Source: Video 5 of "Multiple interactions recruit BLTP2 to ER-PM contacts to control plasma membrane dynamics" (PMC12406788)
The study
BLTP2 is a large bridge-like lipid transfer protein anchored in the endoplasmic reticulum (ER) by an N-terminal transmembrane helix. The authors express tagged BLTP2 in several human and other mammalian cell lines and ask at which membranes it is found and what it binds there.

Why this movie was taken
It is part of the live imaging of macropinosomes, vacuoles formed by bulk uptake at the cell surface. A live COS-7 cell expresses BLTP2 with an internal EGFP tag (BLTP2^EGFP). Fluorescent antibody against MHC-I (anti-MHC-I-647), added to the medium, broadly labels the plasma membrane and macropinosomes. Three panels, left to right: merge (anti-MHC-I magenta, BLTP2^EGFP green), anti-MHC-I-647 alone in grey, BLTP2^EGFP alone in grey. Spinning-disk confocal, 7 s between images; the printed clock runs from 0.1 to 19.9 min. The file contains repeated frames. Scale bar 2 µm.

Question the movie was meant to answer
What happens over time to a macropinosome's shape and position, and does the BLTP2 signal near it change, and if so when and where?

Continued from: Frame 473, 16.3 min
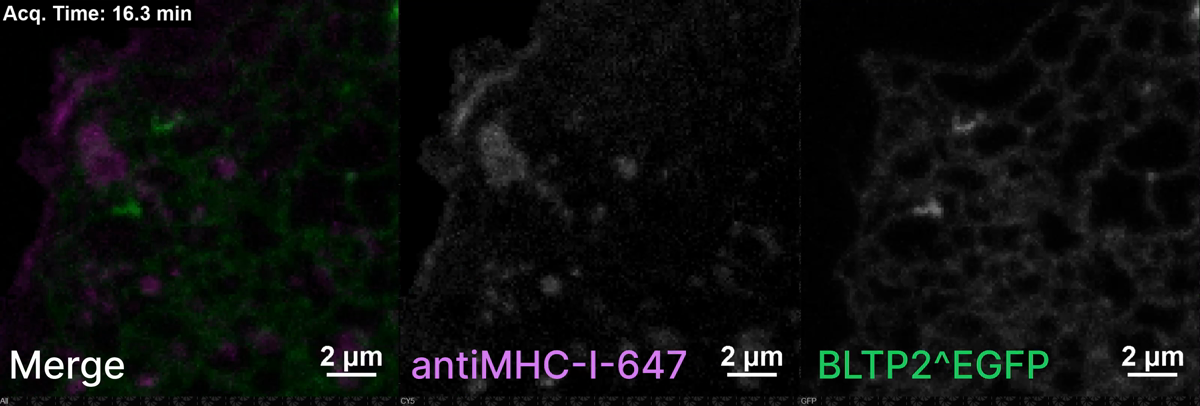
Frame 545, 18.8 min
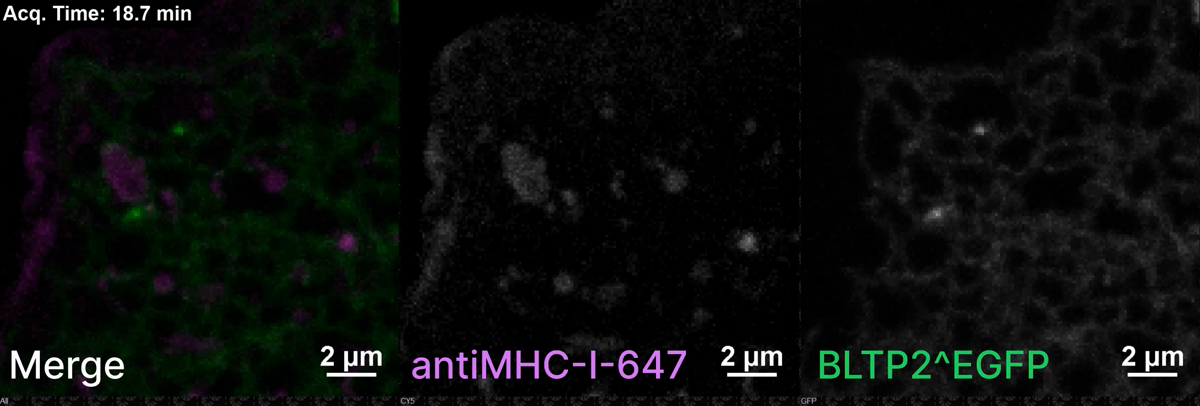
The BLTP2 focus left by the second vacuole condenses and then dwindles, while the one left by the first macropinosome changes shape but holds on. The bent streak from the second vacuole shortens to a rod by 17.0 min on the clock and a tight spot by 17.5 min, then loses about half its signal by 18.7 min. The ER network around it does not dim, so this is a real loss of BLTP2 from the site rather than bleaching. No MHC-I vacuole reappears there, which favours true collapse over focus loss. ER contacts probably crowd onto shrinking membrane, then loosen as it is consumed. The other focus goes from a branched patch to a short streak and fluctuates in strength without a clear decline, so contacts can last very different times.

At the margin, the bright MHC-I fold unfolds into a thin, spreading sheet, and BLTP2 does not gather there. The larger MHC-I body is left behind, about 1 µm farther in, and its inward tail breaks up into small separate bodies, perhaps by fission. It comes to lie beside one existing BLTP2 focus but shows none of its own yet, so proximity alone does not show recruitment. A compact MHC-I body deeper in the cell, bright from 17.0 min, also lacks one.

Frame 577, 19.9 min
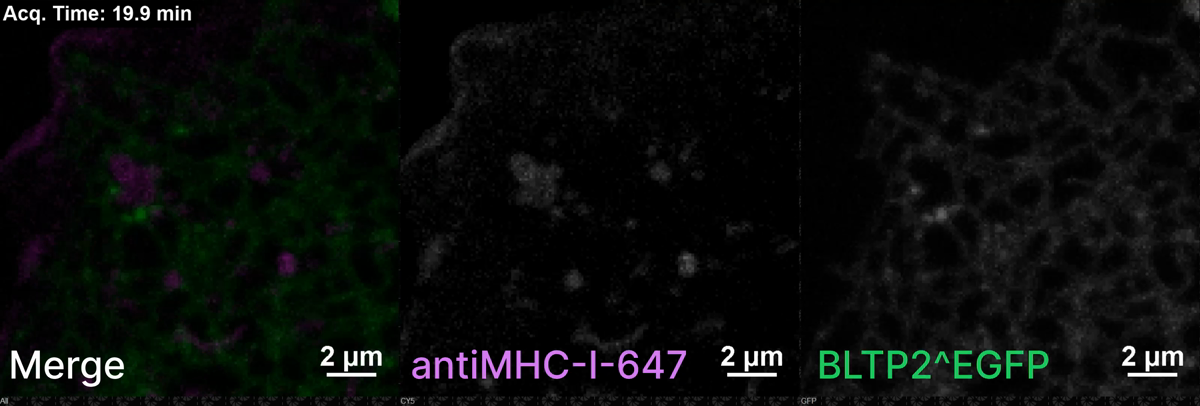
The larger MHC-I body may now be starting to gain BLTP2 of its own. Until 19.2 min on the clock its only BLTP2 neighbour is the streak left by an earlier vacuole. From about 19.4 min a second, weaker spot appears on its margin-facing side and strengthens, and both remain at 19.9 min as its outline becomes lobed. This resembles the patches that preceded the first collapse. However, the streak may simply have split, or ER may have shifted, and the movie ends before any collapse.

The second vacuole's BLTP2 spot fades almost into the ER, as expected if contacts dissolve once their membrane is used up. A compact MHC-I body deeper in the cell disappears from one place and appears about 3.4 µm away within one 7 s interval at 19.0–19.1 min, without BLTP2; that would be about 0.5 µm/s, a plausible motor speed, though a different body could have come into focus. The margin spreads outward, also without a focus.

Overall, BLTP2 gathers on these vacuoles late and locally, before collapse, and then marks the tubules they become. The study's PI(4,5)P2 movie suggests that this is when such vacuoles rejoin the plasma membrane; lipid transfer and fusion remain untested here.

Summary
The cell has internalised plasma membrane in bulk, and ER-anchored BLTP2 gathers on the resulting macropinosome only late. At 0.1 min the MHC-I-labelled vacuole, almost 5 µm long, has no BLTP2 coat, while BLTP2 is spread through the ER with a few bright spots. From about 1.0 to 3.4 min BLTP2 patches build up at the vacuole's two ends, rising three- to fourfold over it while the ER stays constant. At about 3.8–4.0 min the vacuole collapses by rapid fluid loss into branched tubules carrying BLTP2. By 5.2 min a tubule reaches the ruffling margin, and BLTP2 extends part of the way along it. The tubule straightens, detaches at about 8 min and shortens to a BLTP2-rich remnant by 10 min, with little MHC-I left. A smaller vacuole gains a BLTP2 spot by about 14 min and collapses by 16.3 min; its focus then fades. At 19.4–19.9 min BLTP2 spots flank a third MHC-I body. The antibody label bleaches severely, but ER-wide BLTP2 falls only slightly, so the local BLTP2 losses are real.

The likeliest reading, from the study's other movies, is that these vacuoles are fusing back with the plasma membrane: in another COS-7 cell a macropinosome lost PI(4,5)P2, regained it, and then gained BLTP2 as it shrank and tubulated.

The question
The movie answers this clearly for one macropinosome and only partly for others. The vacuole stays a few micrometres inside the margin, changes from two-lobed (0.1 min) to smooth and elongated (2.2 min), then collapses into a tubule extending to the margin (5.7 min), which later shortens to a small remnant. BLTP2 does change: absent at first, dotted at the inner tip by 1.0–1.2 min, patchy at both ends by 2.2 min, before collapse, and strongest along the inner tubule at 5.7 min. A compact focus remains at 13.8 min. The second vacuole supports the same order, and its MHC-I brightens as it narrows, which argues against focus loss. Fusion with the surface, lipid transfer and any causal role for BLTP2 are not shown here. In BLTP2-knockout HeLaM cells expressing HRas G12V, dextran from outside enters some of the accumulated vacuoles, so opening to the surface does not appear to need BLTP2.

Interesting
1. BLTP2 lags on the outer tubule: MHC-I reaches the margin by 5.2 min, but strong BLTP2 covers only the inner 6–7 of roughly 10 µm at 5.7 min. Contacts may form on tubule already laid down rather than pull it out. Moderately sure. Test: faster volumetric imaging with a general ER marker, and tubulation in BLTP2-depleted cells.

2. BLTP2 stays bright where MHC-I becomes scarce, on the inner tubule and remnant. The MHC-I loss is local, beyond the general bleaching, and the remnant's BLTP2 total hardly changes as it contracts at 9.5–10 min. Membrane may drain to the surface while contacts are packed together. Fairly sure of the mismatch, unsure of its cause. Test: a second membrane marker and correlative electron microscopy.

3. BLTP2 begins to arrive in patches while the vacuole is still plump, more than two minutes before collapse. Either a narrow opening to the surface forms early and returns PI(4,5)P2, licensing contacts before the fluid escapes, or a maturation step comes first. A brief BLTP2 spot on the second vacuole at 11.7–12.6 min that dissolved without collapse shows recruitment can reverse. Moderately sure of the order, unsure of the trigger. Test: a PI(4,5)P2 probe, BLTP2 and a dye added to the medium, imaged together.

